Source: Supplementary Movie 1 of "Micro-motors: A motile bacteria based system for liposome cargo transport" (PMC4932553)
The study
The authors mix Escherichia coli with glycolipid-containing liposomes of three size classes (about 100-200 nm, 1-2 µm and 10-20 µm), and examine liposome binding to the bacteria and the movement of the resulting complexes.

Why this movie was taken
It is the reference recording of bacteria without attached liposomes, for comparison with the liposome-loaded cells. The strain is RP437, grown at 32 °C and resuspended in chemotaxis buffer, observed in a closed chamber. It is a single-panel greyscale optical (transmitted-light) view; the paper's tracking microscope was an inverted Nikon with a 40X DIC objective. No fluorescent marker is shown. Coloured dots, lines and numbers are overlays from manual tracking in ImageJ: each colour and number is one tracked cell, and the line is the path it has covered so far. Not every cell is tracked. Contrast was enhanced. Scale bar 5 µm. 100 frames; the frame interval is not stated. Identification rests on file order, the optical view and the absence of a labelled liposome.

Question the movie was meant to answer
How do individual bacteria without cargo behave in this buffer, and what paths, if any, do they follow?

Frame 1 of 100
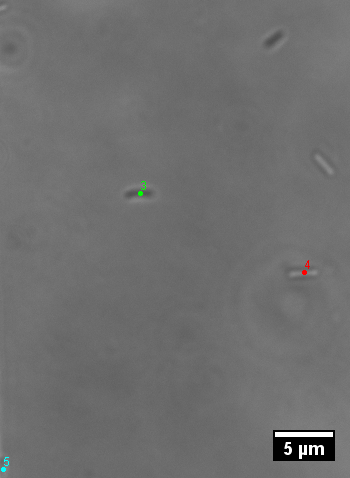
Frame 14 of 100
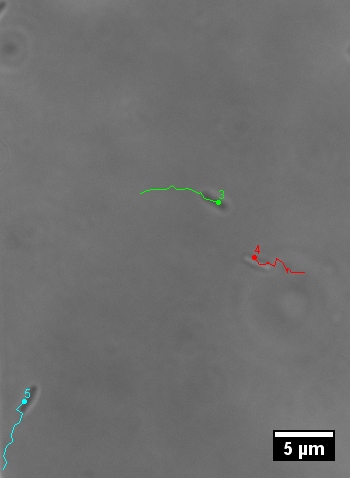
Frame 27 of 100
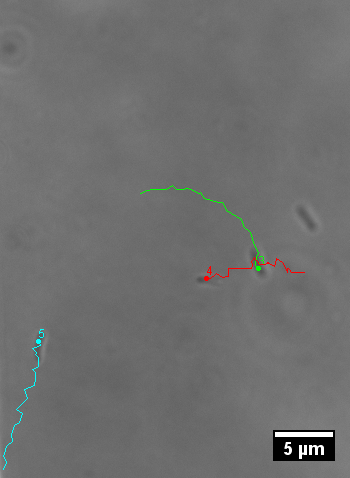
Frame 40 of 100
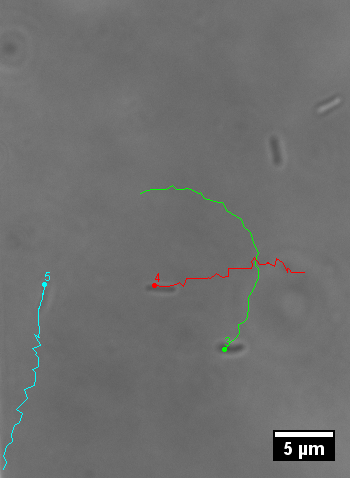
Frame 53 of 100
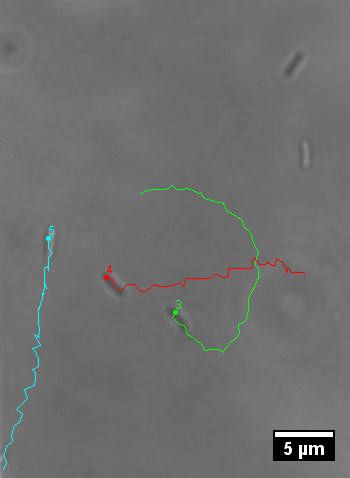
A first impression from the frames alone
The separate bright visitors may be one cell circling counterclockwise with a period of about 55-57 frames. Seen: a bright cell leaves at the border near frames 9-10. A bright cell enters about 6-7 µm above that exit near frame 34, makes a counterclockwise U-turn and leaves near frames 63-65, within about 0.5 µm of the first exit. A bright cell enters again near frame 91, about 1 µm from the earlier entry, and starts the same turn. Both absences last about 25-27 frames. The visible half circle has a radius of about 3.4 µm and a speed near 0.37 µm per frame, so the hidden half should take about 28 frames, close to both gaps. Inference: one cell is held on a tight circle, probably by a surface, and the border cuts the circle in half. My notes treated these as separate cells and counted two of them as independent evidence that bright cells turn counterclockwise; that support may be one individual. If so, cell 3 is not the only looping cell, and the most stable orbit in the movie was left untracked.

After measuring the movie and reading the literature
One bacterium probably circles across the movie's edge
Three appearances of a bright bacterium at the right edge are probably one E. coli on a loose, drifting counterclockwise loop about 7 µm wide. A wider still in the paper appears to show it on the hidden side during the first of its two absences, while nothing checks the second.

A bacterium swimming close to a wall usually curves, and a cell that keeps curving comes back. The first reader proposed that three bright 'visitors' at the right border are one such cell. I could not check the second absence in any wider view, and I could not test what holds the cell; and one test came out at the refutation threshold.

A bright rod is in view in frames 1-10, 34-65 and 90-100 only. Its centre crosses the border at frames 7.5, 35.2, 63.4 and 91.4, so hidden, seen and hidden intervals are each 28 frames. The two exits lie 0.5 µm apart, the two entries 1.2 µm apart, headings agree within about 8 degrees, and three of three visits turn counterclockwise on screen. Length, width and contrast agree, though length is weak evidence because cell 5 shares it.

Against a stable orbit: visits 1 and 3 curve less than visit 2 and lie 0.8-1.0 µm inside its circle. That circle predicts a period near 50 frames, not 56, and its uniform rotation misses visit 1 by 2.35 µm, one body length. Letting the centre drift about 1.3 µm per turn reduces the misfit to 0.39 µm rms, at the cost of two extra parameters. 'Loose, drifting loop' is as far as the data go.

The best test is a wider view, and the paper seems to contain one. Fig. 3D, captioned only as motile bacteria, shows the same ring, cell 3, half-bright cell 4 and incoming dark visitor. Tracked positions fit frame 16 and worsen steadily afterwards; shapes suit frame 17. Beyond the movie border the still shows one bright rod, 0.25 µm from the drift model and about 0.5 µm from the plain circle. A random position would do as well to within 1 µm about 3% of the time. Landmarks were read by eye. This checks one of two absences, so I put visits 1 and 2 as one cell at 92%, and all three at 85%.

Circling near surfaces is established, clockwise at solid walls and counterclockwise at slip or air interfaces; here the surface is inferred. The nearest paper opened, PMC6739365, reports long circular paths with larger mean radius. The source paper says only that cells moved clockwise and counterclockwise in Movie 1.

The consequence is modest: count the visitors once. Support for 'bright counterclockwise, dark clockwise' then rests on one strongly turning bright cell, with cell 5 partly against it. This is one cell in one movie, an ordinary behaviour re-identified.

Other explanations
1. Different bright cells in some visits: about 15% for at least one replacement, mostly at the second absence. For: unequal curvature between visits; rigid-circle misses; non-specific length; distinct dark cells do use this border (one leaves at y=50 in frame 13, another enters at y=255 in frame 16, too far apart to be one). Against: intervals, headings, and the bright cell on the hidden arc in the first absence. My likelihood-ratio sketch ranged from 5 to 600 for two returns with hand-chosen inputs, so it is not used.
2. A stable, exactly repeating orbit (the first reader's wording): not supported; path shifts 0.5-1.2 µm at the border and misses by up to one body length.
3. Adhered or tethered cell, as the authors say for Movie 5: unlikely, under 5%. The body travels about 7 µm across.
4. Splice, drift or focus artefact: under 2%. Frame-to-frame change is uniform and other cells progress continuously.
5. Fig. 3D is an unrelated field: about 3%. The match is multi-landmark, but coordinates were read by eye from a low-resolution panel, and the paper never says the still comes from this movie.

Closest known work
Nearest: PMC6739365 (opened, passages): E. coli trapped at surfaces in long circular paths, mean R 13.7 µm with a wide spread in angular speed; cells can pass to the chamber's other surface. Same: persistent surface circling. Differs: larger mean radius; no re-identification of a cropped cell.
PMC5822344 (opened, passages): single E. coli at an air-liquid interface swim in arcs, 86% counterclockwise, complete circles in few cases, mean R 24.4 µm. Same: CCW circling. Differs: interface and radius.
PMC4438609 (opened, passages): simulations, CW at no-slip and CCW at slip surfaces.
PMC13078776 (opened, passages): E. coli clockwise seen from above a solid surface, radius peak about 10 µm.
PMC4932553 (source): mentions CW and CCW only.
Left as new: only the identity of this one cell and its 3.3 µm drifting loop. The behaviour is known.

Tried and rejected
Fixed circle for all visits: rms 0.67 µm. Length and contrast as an identity tag: not specific. Coincidence likelihood ratio: depends on chosen inputs. The first reader's 'hidden half about 28 frames': the fitted centre lies inside the frame, so the rigid visit-2 circle hides less than half a turn, about 21-22 frames by geometry; observed 28. First Movie 5 axis script failed, redone in a check. Frames 18-23 as the time of Fig. 3D: rejected. A check compares its frame-16 prediction with a still position registered at frame 17, so the frame-16 error is approximate. Not run, no tool calls left: automatic image registration of Fig. 3D (the figure is not in the sandbox as a file) and a comparison of body wobble between visits.

